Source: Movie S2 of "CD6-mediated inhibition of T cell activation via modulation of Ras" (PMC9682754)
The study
The authors study how the T-cell surface receptor CD6 affects signalling, using Jurkat E6.1 T cells that meet Raji B cells acting as antigen-presenting cells. They built a FRET biosensor for the GTPase HRas, called MRS2.

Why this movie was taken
To test the sensor during cell contact. E6.1 cells carry MRS2 (top row) or MRS2-S17N, a control with a mutation that prevents HRas activation (bottom row). Left pair of columns: unloaded Raji cells; right pair: Raji cells loaded with superantigen (sAg). #1 and #2 are two example cell pairs per condition. Raji cells carry no sensor. Colour over the grey brightfield image is the FRET/Clover ratio, from 0.3 (blue) to 0.8 (red to white); a higher ratio reports more HRas activity. Live widefield imaging, 60x, 37 °C, one frame per minute: 5 min of E6.1 cells alone, a pause to add Raji cells, then 30 min more. No clock or scale bar is visible; the first and last frames supplied look the same, so the movie may loop.

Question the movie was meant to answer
Do the ratio and the location of the sensor signal change when E6.1 cells meet Raji cells, and does this differ with sAg or between the two sensors?

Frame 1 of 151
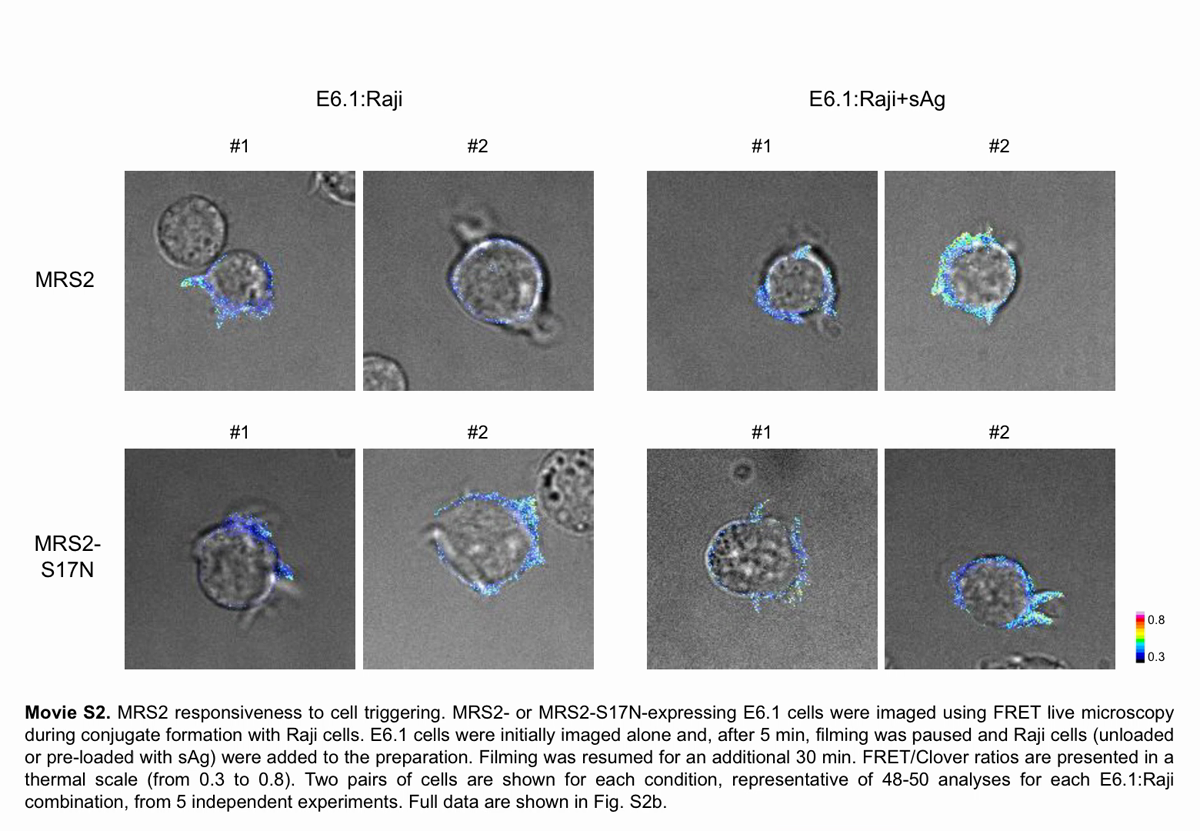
The T cells are close to their resting state, with HRas activity mostly low. Jurkat E6.1 cells normally recognise antigen by pressing their T-cell receptors against an antigen-presenting cell. Superantigen substitutes for specific peptide by bridging MHC class II on the Raji cell to the receptor. From other work, Lck and ZAP-70 then phosphorylate LAT, and the exchange factors RasGRP1 and SOS load Ras with GTP, feeding the Raf–ERK pathway [PMC3762125]. Unloaded Raji cells can still engage adhesion and accessory receptors, so the movie can separate contact alone from receptor triggering. S17N Ras cannot adopt the active state, so its ratio estimates the sensor's background.

Both sensors outline the cell edge, as expected if HRas's lipid anchors hold them at the plasma membrane, and they fill ruffles and spiky protrusions, where folded membrane probably concentrates signal. Most ratios lie near the low end in both rows, at about 0.35–0.38. The second MRS2 cell in the sAg set is somewhat higher, near 0.41 with mid-scale flecks along its ruffled side, so resting cells vary and each is best judged against its own start. Sensor-free cells touch or adjoin two of the T cells in the unloaded sets; if this is the pre-Raji phase, they are probably non-expressing E6.1 cells. No cell yet shows a broad, flattened synapse.

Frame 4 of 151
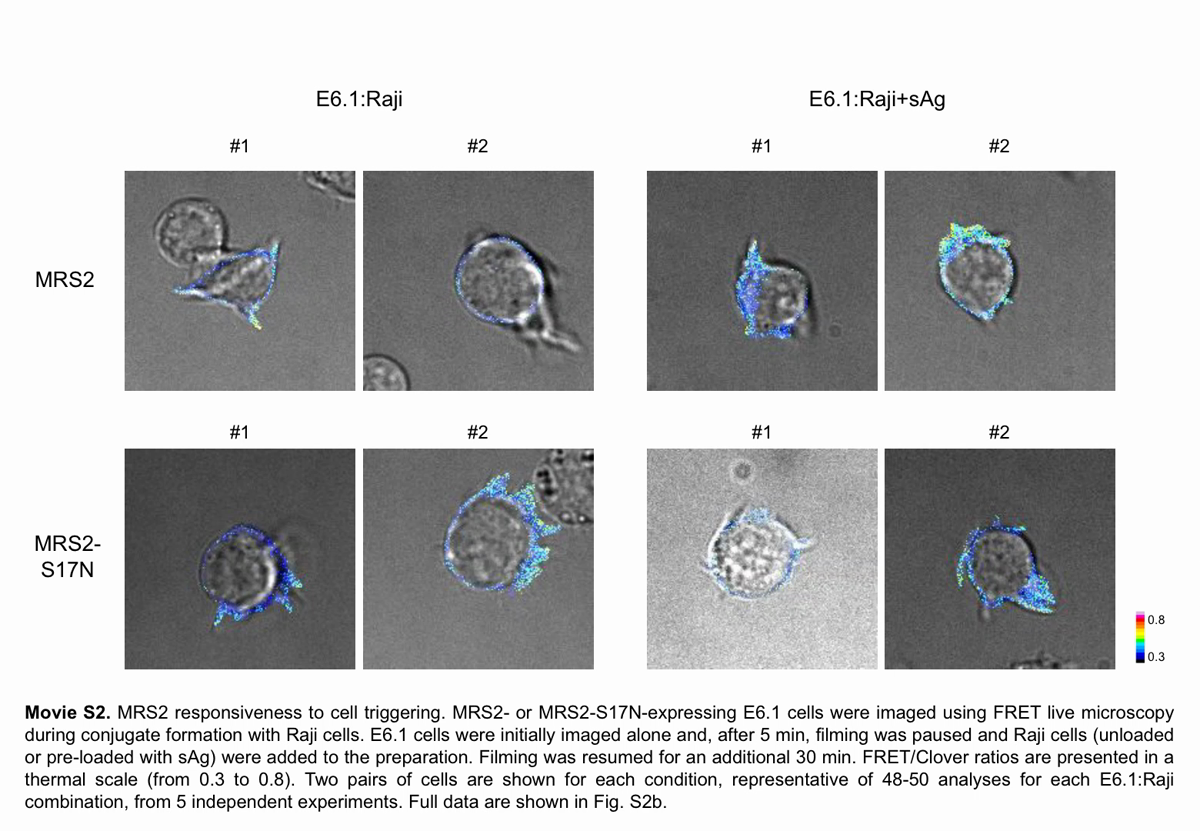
The T cells are remodelling their surfaces while HRas activity stays near its starting level, so this looks like spontaneous motility rather than a response to triggering. The first MRS2 cell in the unloaded set pulls from a rounded shape into an angular one with pointed tips. In the sAg set, the first MRS2 cell spreads a veil along one flank, and the second gathers its ruffles at one pole while its other end tapers, keeping its slightly raised, low-to-middle ratio. Branched actin growth probably drives this. Jurkat cells lack the PIP3 phosphatases PTEN and SHIP1 [PMC3445557], and the resulting high PIP3 may keep them ruffling without antigen.

S17N cells do the same: one fills a forked protrusion into a broad fan, and another extends more processes on the side facing its neighbour. Their thin tips also show scattered higher ratios, so similar flecks on MRS2 protrusions cannot by themselves be read as HRas activation. The paler S17N sAg #1 overlay reflects brighter brightfield. No new partner has arrived.

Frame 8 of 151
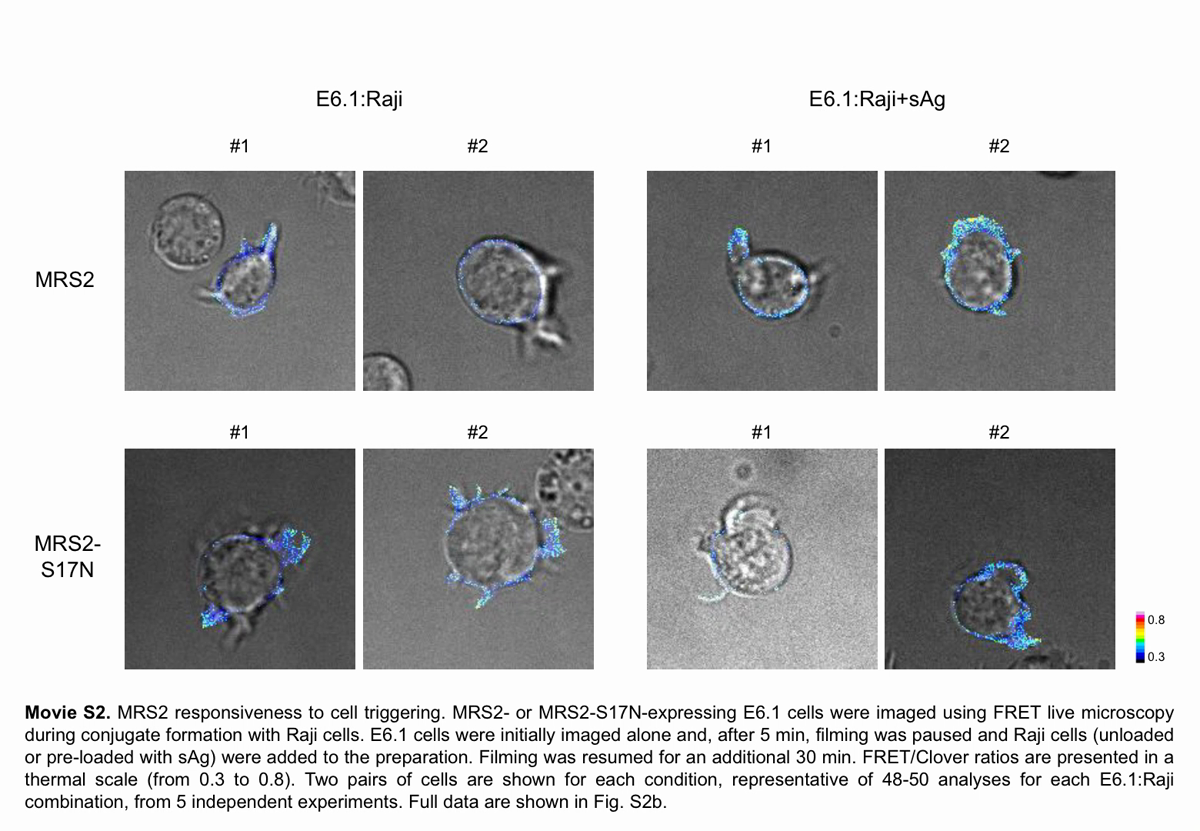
The T cells keep turning over their protrusions without a rise in HRas activity, which fits cells still probing at random. The first unloaded MRS2 cell shortens into an oval, trades its pointed tips for one tall horn and a fine process, and pulls clear of its sensor-free neighbour, so that contact was too weak to hold and left no lasting ratio change. In the sAg set, the first MRS2 cell withdraws its flank veil, leaving one looped protrusion. The second keeps its ruffled pole, but the ratio there slips slightly, so its high start looks like fluctuating background rather than growing activation.

S17N cells remodel as strongly: one resolves its ruffles into clumps at opposite ends, and another replaces its fan with curved folds while shifting position. Blocked HRas activation of the sensor therefore does not stop this motility, although endogenous Ras may still support it. S17N sAg #1 raises a large fold with almost no ratio signal, probably because the fold is out of focus or too dim, so missing signal need not mean missing HRas.

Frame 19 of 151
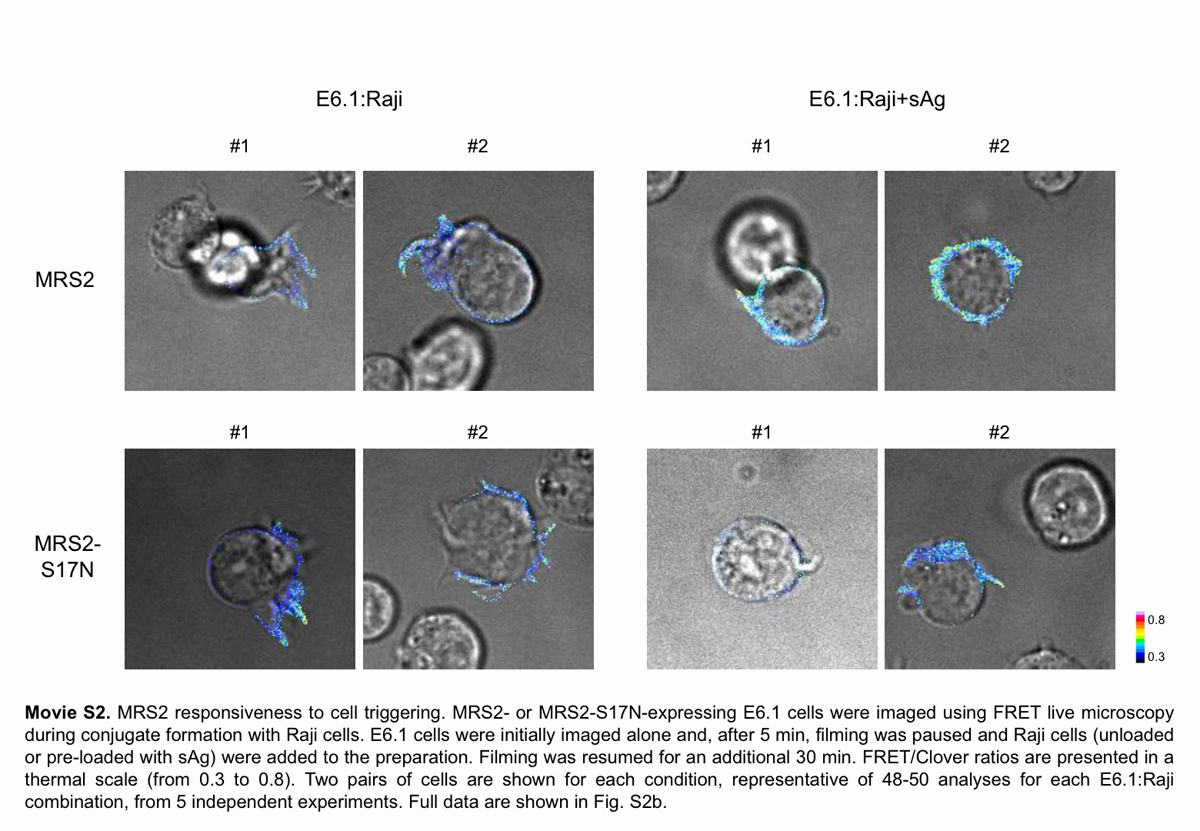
The Raji cells have now arrived, which ends the resting phase and makes antigen recognition possible. In the sAg set, the first MRS2 cell meets a Raji cell, and some higher flecks sit on a flank protrusion beside the contact. Its overall ratio, about 0.40, barely exceeds its own resting range of 0.37–0.39, so contact has come before any clear HRas response. The second sAg MRS2 cell shows why caution is needed: while still alone it threw out spikes that carried middle-to-high values, then lost them, and it now holds low-to-middle values around its rim with no Raji cell touching it.

In the unloaded set, a bright, defocused Raji cell overlaps the first MRS2 cell and is probably still settling from above, so overlap may not yet mean adhesion. That T cell's ruffles point away and stay low. The second unloaded MRS2 cell, smooth until now, raises large low-ratio ruffles that began before the Raji cells came, so they are spontaneous. The other T cells have Raji cells nearby at most, and S17N cells keep ruffling at low ratios. The earlier sensor-free neighbours predate this arrival, supporting their identity as non-expressing E6.1 cells.

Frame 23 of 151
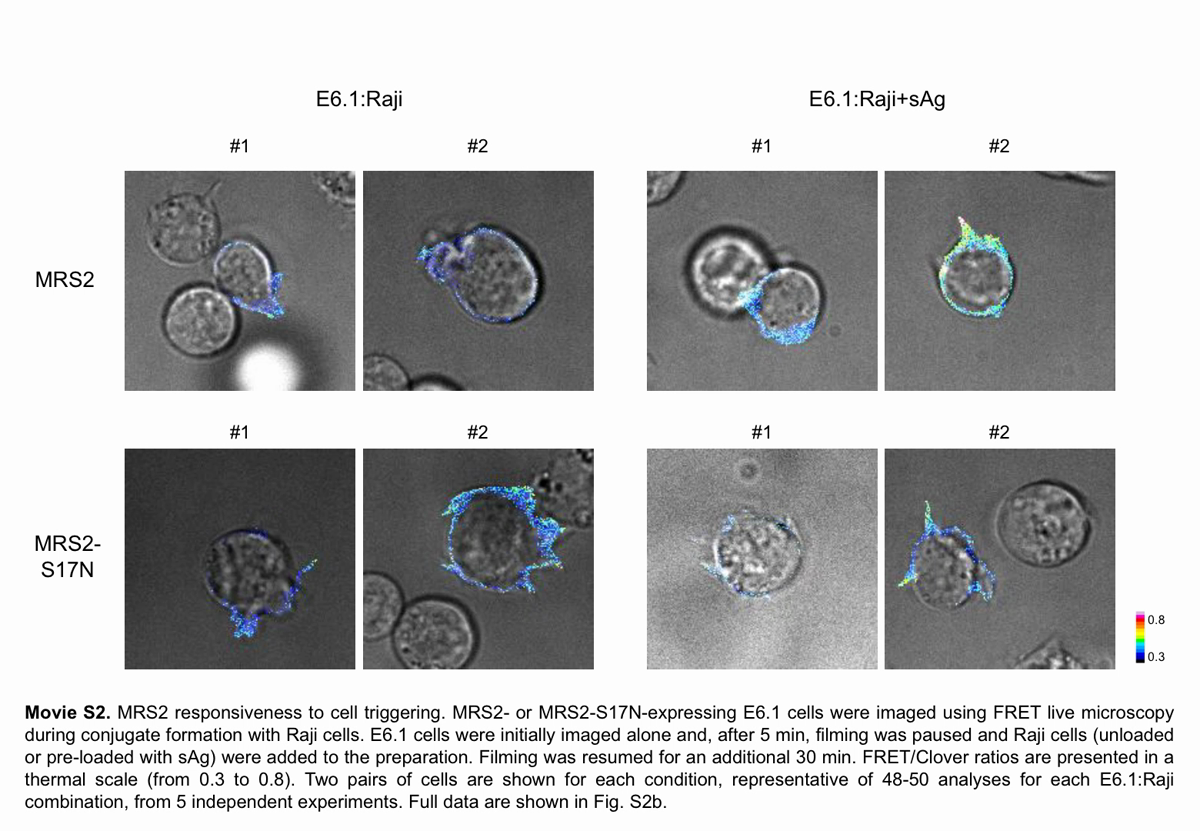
Contact alone and HRas activity remain uncoupled so far. In the unloaded set, the Raji cell has probably settled beside the first MRS2 cell, which now rounds up against a sharply focused partner, while another defocused cell is drifting in beyond it. The T cell's ruffles stay low and to one side of the contact, as expected if adhesion without superantigen triggers the receptor weakly.

The first sAg MRS2 cell holds its Raji partner but draws in the flank protrusion. Its sensor gathers beside the contact and in a fold at the far end, at an unchanged ratio near 0.40, so touching the Raji cell has not yet activated HRas visibly. Folded membrane could explain both patches without local recruitment of HRas.

The strongest increase is in the second sAg MRS2 cell, which raises a spike reaching high values although no Raji cell visibly touches it. S17N spikes also carry raised tips, so geometry or weak signal may contribute, but this cell's middle values extend around its body, probably reflecting a high baseline.

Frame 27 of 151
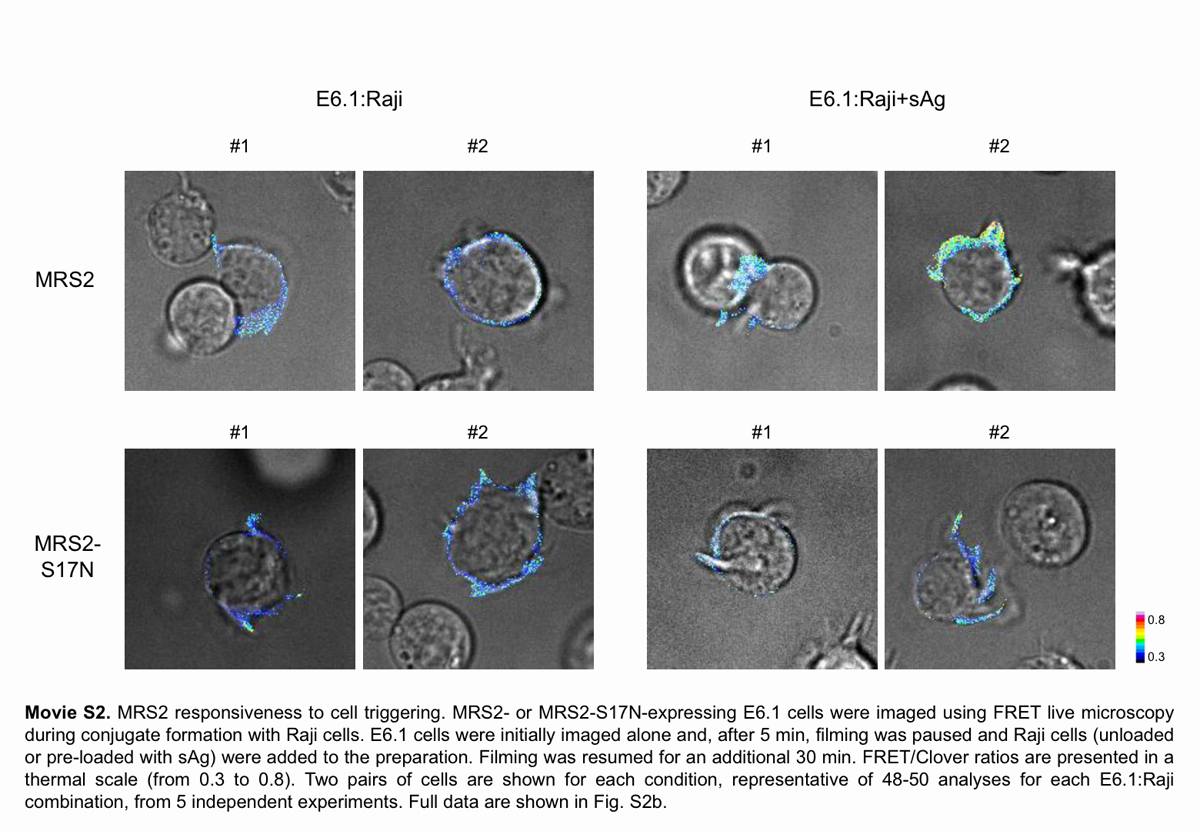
The first sAg MRS2 cell is polarising toward its Raji partner, the clearest contact-directed response so far. It has withdrawn its far-end fold, and most of its sensor now lies in a broad, folded patch at the contact, with thin arms reaching along the Raji surface. Receptor triggering probably directs actin-driven spreading there, building an early synapse. Ratios stay low-to-middle with scattered higher flecks, so HRas-bearing membrane has relocated more clearly than HRas activity has risen.

The first unloaded MRS2 cell also broadens against its sensor-free partner, but its signal runs along the free side and collects in a low-ratio ruffle at the contact's edge. Adhesion can therefore reshape the cell without the same focusing. That partner was absent before Raji addition, so it is almost certainly a Raji cell.

The second sAg MRS2 cell broadens its elevated membrane into a ruffled cap that still bears a spike, at an unchanged ratio near 0.48, without visible contact. A Raji cell with processes has come close but a gap remains. S17N cells keep ruffling at mostly low ratios.

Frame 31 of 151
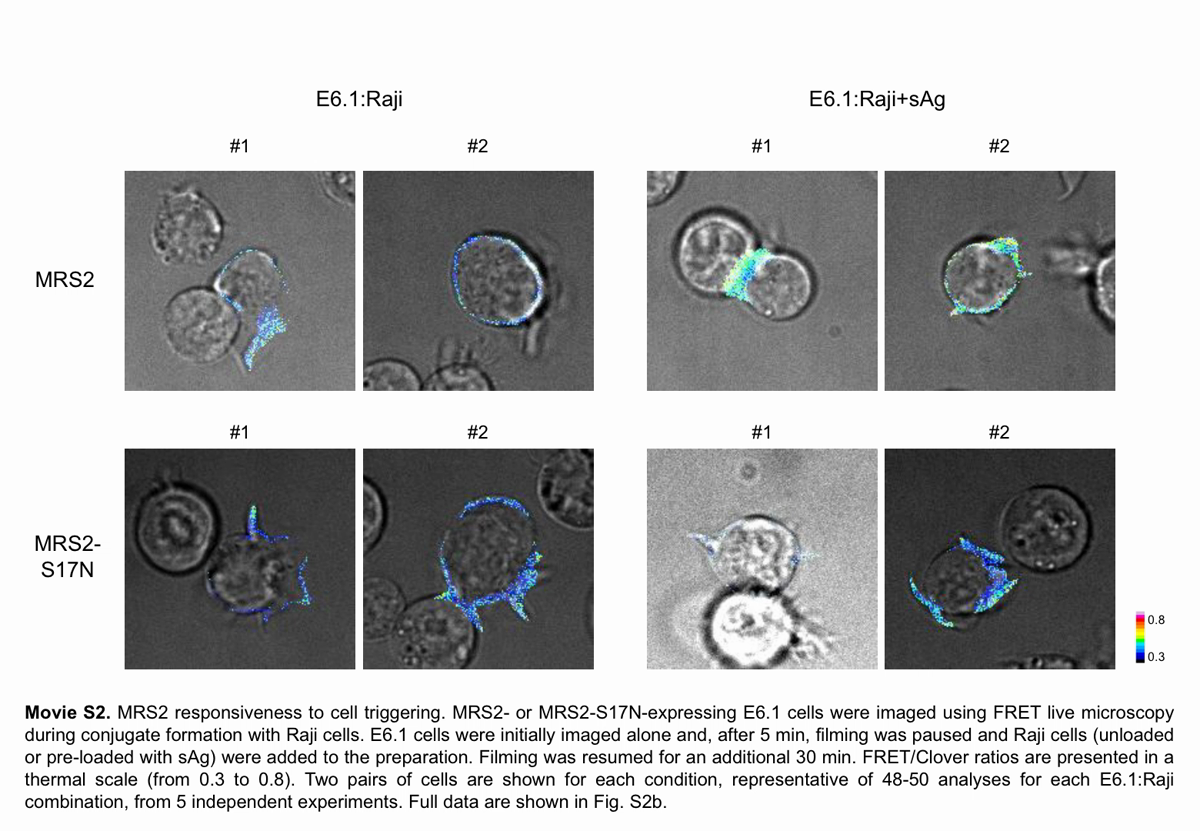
The first sAg MRS2 cell now shows this movie's first convincing link between synapse formation and HRas activation. It has resolved its irregular patch and arms into a broad band spanning the Raji contact, while its free edge keeps almost no detectable signal. Within one imaging step, about a minute, its ratio rose from about 0.41 to 0.48, above anything it showed at rest, with higher flecks. Receptor signalling probably drives both actin-based spreading and local GTP loading by SOS and RasGRP1. Other Ras-GTP probes also gather at the synapse of primary T cells conjugated to antigen-presenting cells [PMC3762125]. Membrane folding alone could concentrate the sensor, but should not by itself raise its ratio this far.

The S17N sAg cells support that reading. The second gathers thick folds facing its Raji neighbour, yet they stay low, near 0.38; the first has a Raji cell against it but keeps its sensor in lateral spikes, perhaps because contact is new.

Without sAg, the first MRS2 cell stays attached but sends a low-ratio fan away from the contact. The second sAg MRS2 cell shrinks its elevated cap, still untouched.

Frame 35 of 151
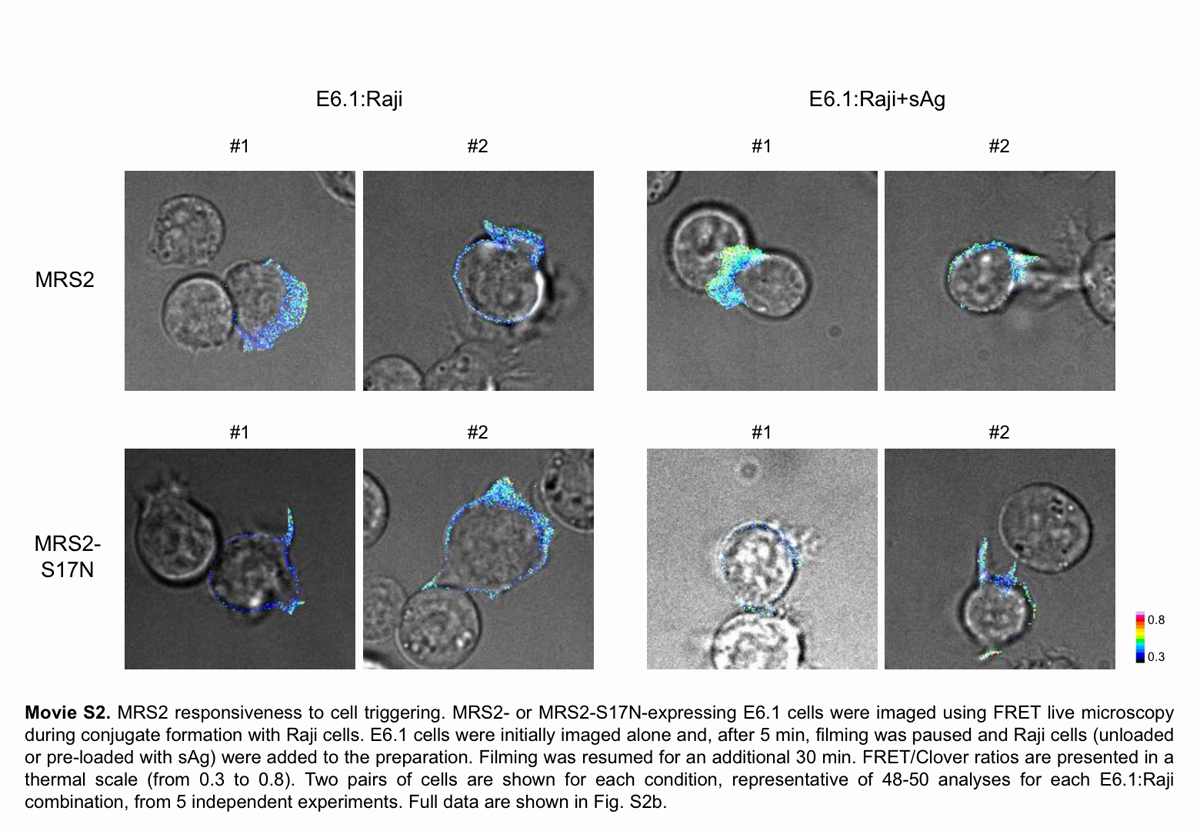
The first sAg MRS2 cell is sustaining its synapse while reshaping it. Its straight contact band has bent into two lobes that curve along the Raji surface, probably as actin-driven lamellae keep spreading. One lobe keeps middle ratios with higher flecks, but the other is closer to low-to-middle, so HRas activity persists unevenly and has not clearly grown. Continued receptor triggering probably offsets GTP hydrolysis by Ras GAPs.

Without sAg, the first MRS2 cell widens its fan into a crescent opposite its attached partner. The crescent's rim reaches low-to-middle values, so modest increases also occur away from contact.

The second sAg MRS2 cell loses its elevated cap and falls to low-to-middle ratios just as its neighbour's processes appear to reach it, so that first touch brings no rise.

Among S17N sAg cells, the first withdraws its spikes and gains a thin, low-to-middle contact patch, while the second replaces its folds with narrow arms. Sensor can therefore gather at contacts without HRas activation, making location alone weak evidence of signalling.

